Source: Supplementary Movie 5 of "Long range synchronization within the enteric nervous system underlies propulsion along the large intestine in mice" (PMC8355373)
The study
The authors film whole colon isolated from C57BL/6J mice in warm Krebs solution, while recording smooth muscle electrical activity at two sites, to infer how enteric neurons are active along the gut.

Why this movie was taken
It examines a fluid-distended colon whose distension is not uniform along its length. No drug is mentioned. Top left: video of the colon, oral end left, anal end right. Below: extracellular suction-electrode traces, orange from Electrode 1 (proximal colon) and blue from Electrode 2 (distal colon), 30 mm apart. Slower waves are junction potentials; fast spikes are muscle action potentials. Right: diameter map, oral to anal across, time running down; by the paper's convention white is narrow (contracted) and black is wide (dilated). The green line is an overlay marking a position along the colon, on both video and map. Both time bars are 10 s; no clock or length bar is printed.

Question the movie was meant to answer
When the colon is not uniformly distended, how does electrical activity at the two sites compare in timing, and how does it relate to changes in wall diameter?

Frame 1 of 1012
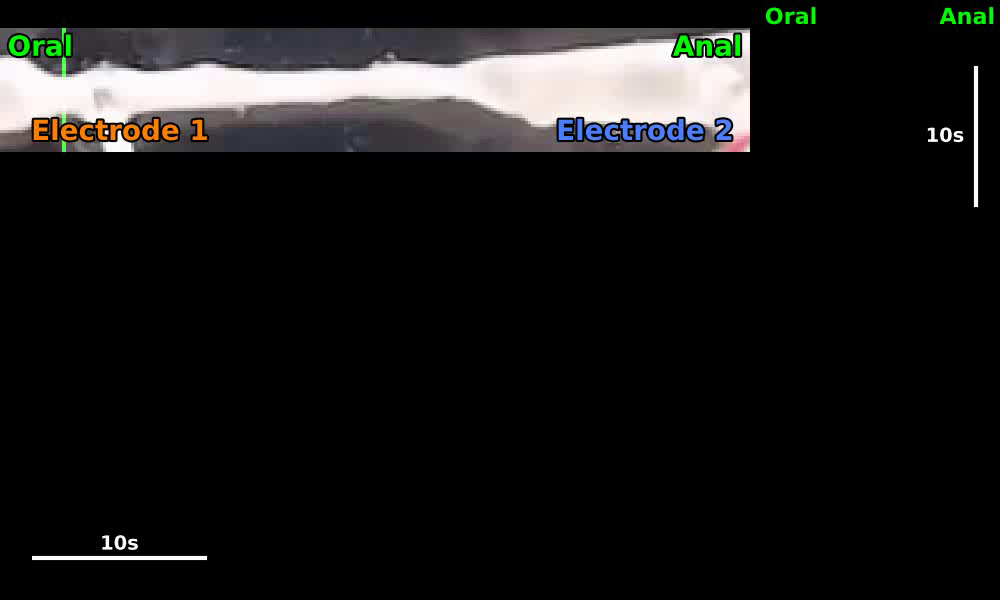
The isolated mouse colon is a muscular tube that carries its own nervous system. Circular muscle narrows it and longitudinal muscle shortens it, while interstitial cells of Cajal help pace both. Between the muscle layers, the myenteric plexus holds sensory neurons, interneurons and excitatory and inhibitory motor neurons. From other work, wall stretch activates this circuitry: cholinergic and tachykinin neurons depolarize the muscle, producing excitatory junction potentials that can trigger action potentials, calcium entry and contraction, while nitric oxide and purines hyperpolarize and relax it. With no brain or spinal cord attached, any coordination must arise within the gut wall.

Here the fluid load is uneven. The distal colon near Electrode 2 is widely distended, the long segment between is narrow, and the wall widens again at the oral edge, just beyond the narrow region by Electrode 1. The narrow stretch could be actively contracted or simply holding little fluid; one still image cannot separate these. The distal wall is presumably under more stretch, so its sensory drive may be stronger. No electrical or diameter record has been drawn yet, so the test ahead is whether muscle 30 mm apart receives synchronized neural input despite such different local distension, and whether both sites then contract alike.

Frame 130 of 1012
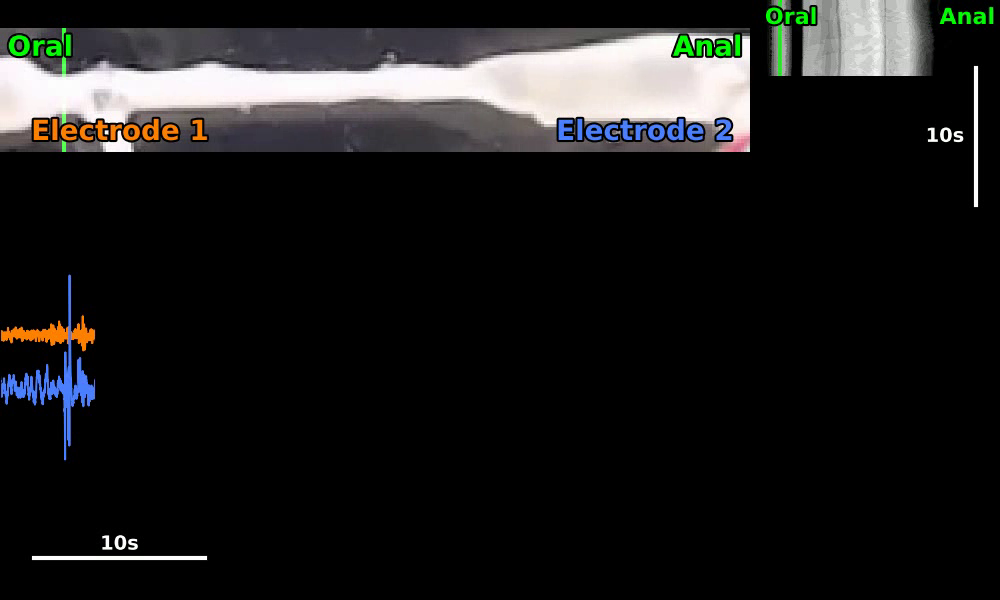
The distal muscle has begun firing under continuing small electrical oscillations. At Electrode 2, deflections recur roughly twice per second, consistent with rhythmic excitatory junction potentials. About 4 s into the record, large fast spikes ride on this activity, probably action potentials as depolarization reaches threshold, and a smaller burst follows within a second. The proximal muscle shows only small fluctuations, growing just before the distal spikes and again near the second burst. This loose overlap could reflect shared neural drive, but it is too brief to establish synchrony, and amplitudes depend partly on suction contact.

The wall has not contracted dramatically. The shoulder of the distal bulge shifts anally by somewhat under a millimetre within the first 2–3 s, pauses, and is already starting back by 5 s. The drift is complete before the large spikes, so they cannot have caused it. Features of the narrow wall and the electrode site slide anally and back with it while the bath background stays still, so much of the movement is probably longitudinal shortening or lengthening rather than circular contraction. Near Electrode 1 the wall changes little in width.

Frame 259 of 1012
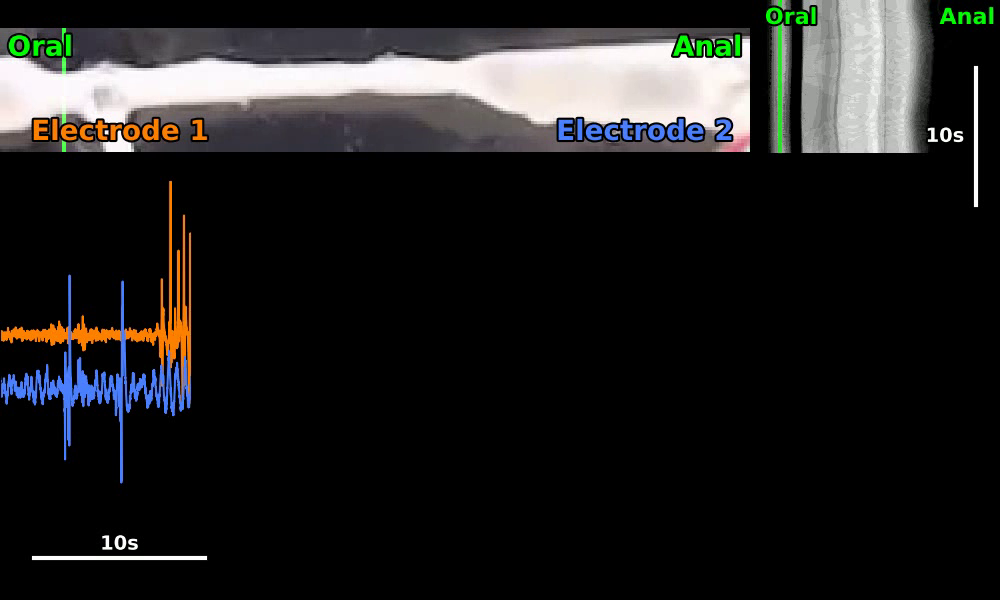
The proximal muscle now fires for the first time, and its bursts fall into step with the distal muscle's rhythm. The distal site fires alone at about 7 s while the proximal record stays quiet, so the two sites do not always reach threshold together. From about 9 s, large action potentials recur at Electrode 1 every 0.3–0.5 s, the tallest reaching the display limit, while Electrode 2 shows enlarging slow oscillations every 0.4–0.5 s but no large spikes. That pattern suggests rhythmic excitatory junction potentials at both sites from a common or coupled neural drive, with local excitability, stretch or inhibition probably deciding where they trigger spikes. In other mouse colon recordings, motor complexes also run at about 2 Hz in neurons and muscle (PMC7418536). Exact phase alignment needs a longer run.

The distal shoulder creeps orally until about 8.5 s, then turns anally again at about the time proximal firing starts. Features along the narrow wall slide the same way, so this is probably a slow longitudinal sway more than a change in circular tone. Proximal firing brings no clear narrowing beyond what that sliding produces. The steady dark band in the map there probably includes the electrode's outline rather than dilation.

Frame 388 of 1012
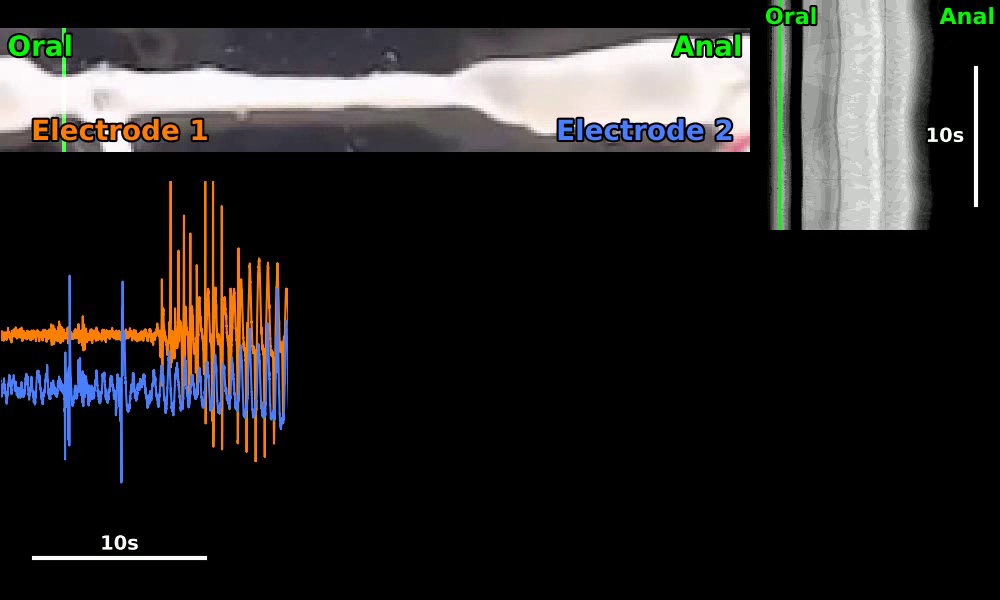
The two sites now appear locked to one rhythm. The proximal muscle keeps firing, with spikes at about 12 s again reaching the display limit. From about 14 s, its record turns into broader, very regular oscillations roughly every 0.5 s. The distal oscillations grow cycle by cycle at the same rate, and their peaks fall within about 0.1 s of the proximal ones. Both sites also slow together, from about 0.43 s per cycle at the start of proximal firing to about 0.5 s, which independent local rhythms would be unlikely to do. This strengthens the earlier suggestion of shared drive: probably rhythmic bursts in coupled myenteric networks deliver excitatory junction potentials to both sites, despite their different distension. Changing suction contact or wall movement could also alter the amplitudes.

Mechanically, the colon mostly sways. The distal shoulder slides anally until about 14 s and then back, with features of the narrow wall moving the same way. The segment just anal to Electrode 1 lightens on the map and then darkens again with this sway, so it shows no lasting narrowing yet despite several seconds of firing. The distal bulge stays wide. No separate contraction is evident for each electrical cycle, so individual twitches are probably too small to resolve or are summing into tone that has not yet narrowed the wall.

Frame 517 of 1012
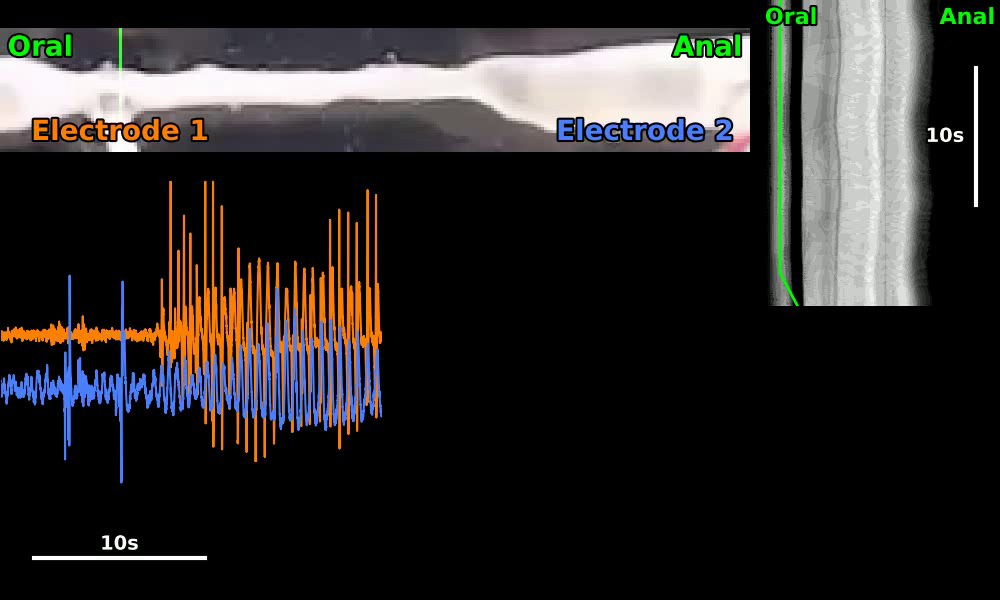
The two regions remain locked to one rhythm while a slow mechanical change develops at the oral end. For about ten more cycles, proximal and distal muscle oscillate together roughly every 0.5 s, strengthening the case for shared myenteric drive. At about 19 s the proximal muscle resumes tall action potentials, about one per cycle, whereas Electrode 2 keeps its large, regular oscillations without comparable spikes. Local excitability or stretch probably determines which cycles trigger firing, though suction contact also affects amplitude.

The wall just anal to Electrode 1 now begins to narrow and stays narrower, the first lasting sign of circular tone, some 7–8 s after proximal firing began. Around 18–21 s the electrode site slides anally by about half a millimetre. The oral bulge's taper lengthens toward it, while the neck right beside the electrode narrows. Longitudinal shortening, building circular tone and fluid pushed from the oral side could all contribute. The overlaid marker starts moving anally at about 19.5 s and reaches Electrode 1 by about 21.7 s. It is a drawn line, so the wall has to show what it follows. The electrical rhythm is nearly simultaneous 30 mm apart, so it does not share this slow speed. The distal bulge stays wide, its shoulder swaying orally until about 19 s and then anally.

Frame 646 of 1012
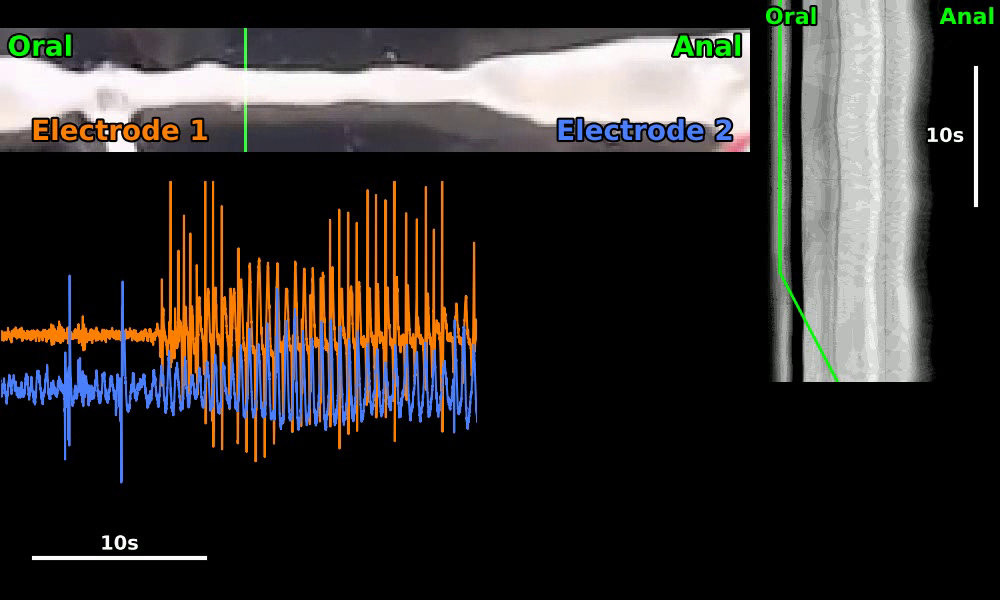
The proximal muscle briefly stops firing tall action potentials while the rhythm shared by both sites continues. Electrode 1 records about one tall spike per cycle until roughly 25.4 s, then only smaller oscillations until a spike returns near 27 s. Electrode 2 keeps cycling throughout, with peaks still close to the proximal ones, and both sites have slowed together to about 0.55 s per cycle. The proximal muscle probably still receives rhythmic excitatory input but falls short of threshold, through local inhibition, weaker excitation or altered suction contact.

The proximal wall finishes its modest narrowing by about 23 s, then holds; it is by then roughly a tenth narrower than before the rhythm began. Much of that narrowing preceded the overlaid marker rather than followed it. The marker runs on anally at about 1 mm/s by my estimate, through wall that is already narrow, and no change in diameter visibly travels with it here. A contraction moving at that speed would need many seconds to cross 30 mm, so it could not synchronize the muscle in any case. The oral taper stays lengthened, and the neck beside the electrode stays narrow. The distal shoulder rests in an anal position and the bulge stays wide.

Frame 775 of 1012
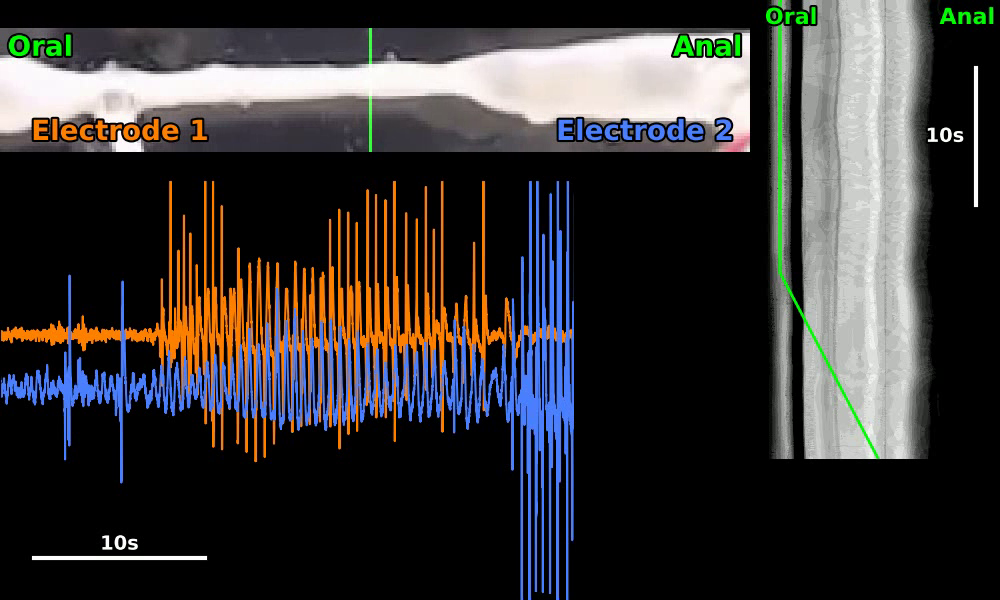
The dominant firing has switched ends: the proximal muscle falls nearly silent as the distal muscle begins intense action potential firing. Electrode 1's last tall spike comes at about 27.8 s, then one broad wave near 29 s and only faint ripples. Electrode 2's shared oscillation falters briefly, then gives large spikes from about 29.5 s, off-scale from 30 s, mostly every 0.4–0.5 s, close to the earlier rhythm. The rhythm generator probably persists, with excitation now reaching threshold distally while proximal drive weakens or is inhibited. Lost suction contact at Electrode 1 could also flatten its record, so the synchrony can no longer be tested securely.

The distal shoulder moves orally by nearly a millimetre, mostly between 27 and 28.5 s, as the wall there widens locally. This comes before the intense firing, so contraction at Electrode 2 did not drive it. Fluid returning from elsewhere in the bulge or local relaxation could, and the added stretch may even help bring the distal muscle to threshold. Once firing is under way the shoulder barely moves, the bulge stays wide and no strong constriction has formed. The marker is still in the narrow segment, well short of Electrode 2, so the distal muscle fires before anything the marker follows could have arrived.

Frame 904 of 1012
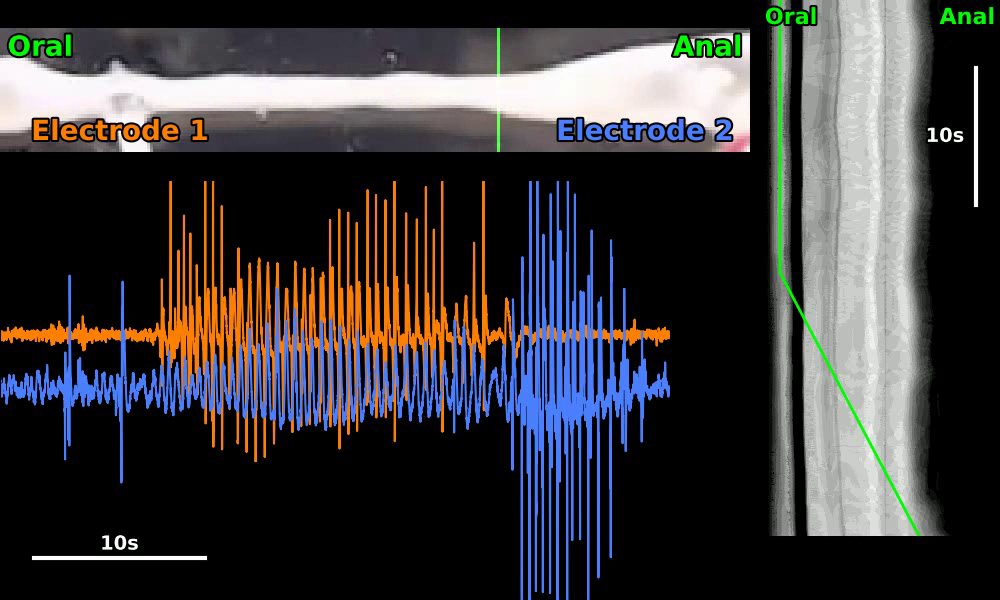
The distal muscle's firing runs down as the wall oral to it finally narrows. At Electrode 2, off-scale action potentials last until about 34 s. Successive bursts then shrink and spread apart, from roughly every 0.4–0.5 s to about 1 s. A small deflection falls midway before the last burst, so the underlying rhythm may continue while some cycles miss threshold. Waning excitatory drive is a likely cause, though contraction pulling the wall against the electrode could also reduce spike size. Electrode 1 shows only faint activity, so synchrony cannot be tested.

The shoulder of the distal bulge edges anally from about 34 s and retreats quickly from about 35.5 s, at close to 1 mm/s. Wall that was distended becomes part of the narrow segment, and the pale zone of the map extends anally just ahead of the marker. Features of the narrow wall slide the same way but more slowly, so longitudinal movement accounts for only part of it. This fits circular muscle contracting and displacing fluid anally. The narrowing wall lies about 1 cm oral to Electrode 2, where the wall is still wide, so the intense firing was recorded some distance ahead of the visible contraction and several seconds before it. The far distal wall remains distended, so emptying is incomplete.

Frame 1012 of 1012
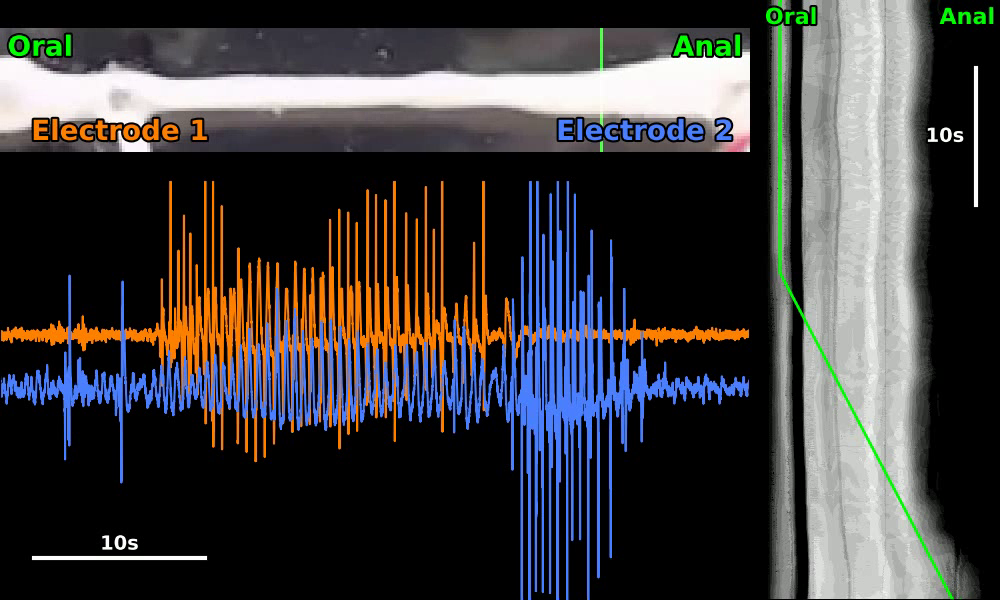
The distal muscle has stopped firing large action potentials, yet its wall keeps narrowing. From about 38 to 43 s, Electrode 2 records only small, irregular oscillations, roughly two per second, probably weak junction potentials below threshold. Electrode 1 stays almost flat, so synchrony remains untestable here.

The distal bulge's shoulder retreats further anally with the marker, at about 1 mm/s by my estimate, as the narrow segment lengthens. Slow relaxation after the burst, continuing contraction just oral to Electrode 2, and fluid displacement could all contribute. A slight swelling in the narrow wall and some map streaks also shift anally, so longitudinal movement probably contributes and not all of the front's advance is circular contraction.

The anal end remains distended, so emptying is incomplete. Overall, the two sites shared a half-second rhythm for much of the record despite unequal distension, but fired most strongly at different times. The diameter change was much slower, suggesting that coordinated neural drive does not by itself produce simultaneous contraction.

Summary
The isolated colon's enteric neurons probably deliver rhythmic excitatory input to widely separated muscle, while local conditions decide where that input triggers action potentials. Early on, the distal muscle spiked alone at about 4 and 7 s. Proximal firing began near 9 s, and from about 9 to 28 s both sites oscillated together despite unequal distension, slowing in parallel from about 0.43 to 0.55 s per cycle. Distal oscillations grew, but the tall spikes in this period were mainly proximal. After the last tall proximal spike, near 27.8 s, dominance switched: the distal muscle fired intensely from about 29.5 to 34 s, then ran down by about 37 s while the proximal record stayed nearly flat.

The wall responded slowly. The distal shoulder swayed by about a millimetre every ten seconds or so, at first together with the narrow wall, so partly by longitudinal movement. The proximal segment narrowed by about a tenth between 16 and 23 s. The overlaid marker moved anally from about 19.5 s at roughly 1.1 mm/s (my estimate), through wall that was already narrow. From about 35.5 s the distal shoulder retreated anally until the end, leaving the far anal wall distended.

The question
Partly answered. Junction-potential-like oscillations shared one rhythm at both sites from about 9 to 28 s, with peaks within about 0.1 s where the timing can be read most finely, from 9 to 21 s (frames 388–646; the traces in 517 and 775 show this best). Strong action potential firing was not shared: it was mainly proximal first, then distal (775, 1012). No diameter change at the electrical rhythm was detectable, within the resolution of the video. Proximal narrowing lagged firing by 7–8 s. Distal narrowing became clear only after 35 s, several seconds after intense firing began and about 1 cm oral to Electrode 2, and continued after large spikes stopped (904, 1012). Neural timing can thus be coordinated while contraction is not. Shared myenteric drive is inferred, since no drug tested it, but a rhythm near 2 Hz matches that of colonic motor complexes in other work (PMC7418536). Suction contact, fluid displacement and longitudinal movement limit the electrical and diameter comparison.

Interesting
1. Sustained distal firing began about 20 s after proximal firing. Over 30 mm that is about 1.5 mm/s, the same order as the marker's speed, and firing led the marker by more than ten seconds at both sites. A slowly advancing zone of excitability may ride on the fast shared rhythm. Low confidence: one event, a straight overlay with no visible wall change under it until the distal shoulder, and earlier isolated distal spikes. Test with more electrodes and repeated events.

2. Proximal muscle fell nearly silent as distal firing began. Descending inhibition, loss of local stretch or lost suction contact could explain it. The record returned to about its pre-firing baseline, which fits quiet muscle but does not exclude lost contact. Low confidence. Test by blocking nitric oxide and purinergic transmission, with intracellular recording to check for hyperpolarization.

3. Distal bursts spread apart as they shrank, from about 0.4–0.5 s to about 1 s. A small deflection midway before the last burst, and small oscillations near two per second afterwards, favour some cycles missing threshold over a slower neural rhythm. The spreading itself is moderately certain; its cause is not. Test by holding distal diameter fixed while imaging myenteric calcium.

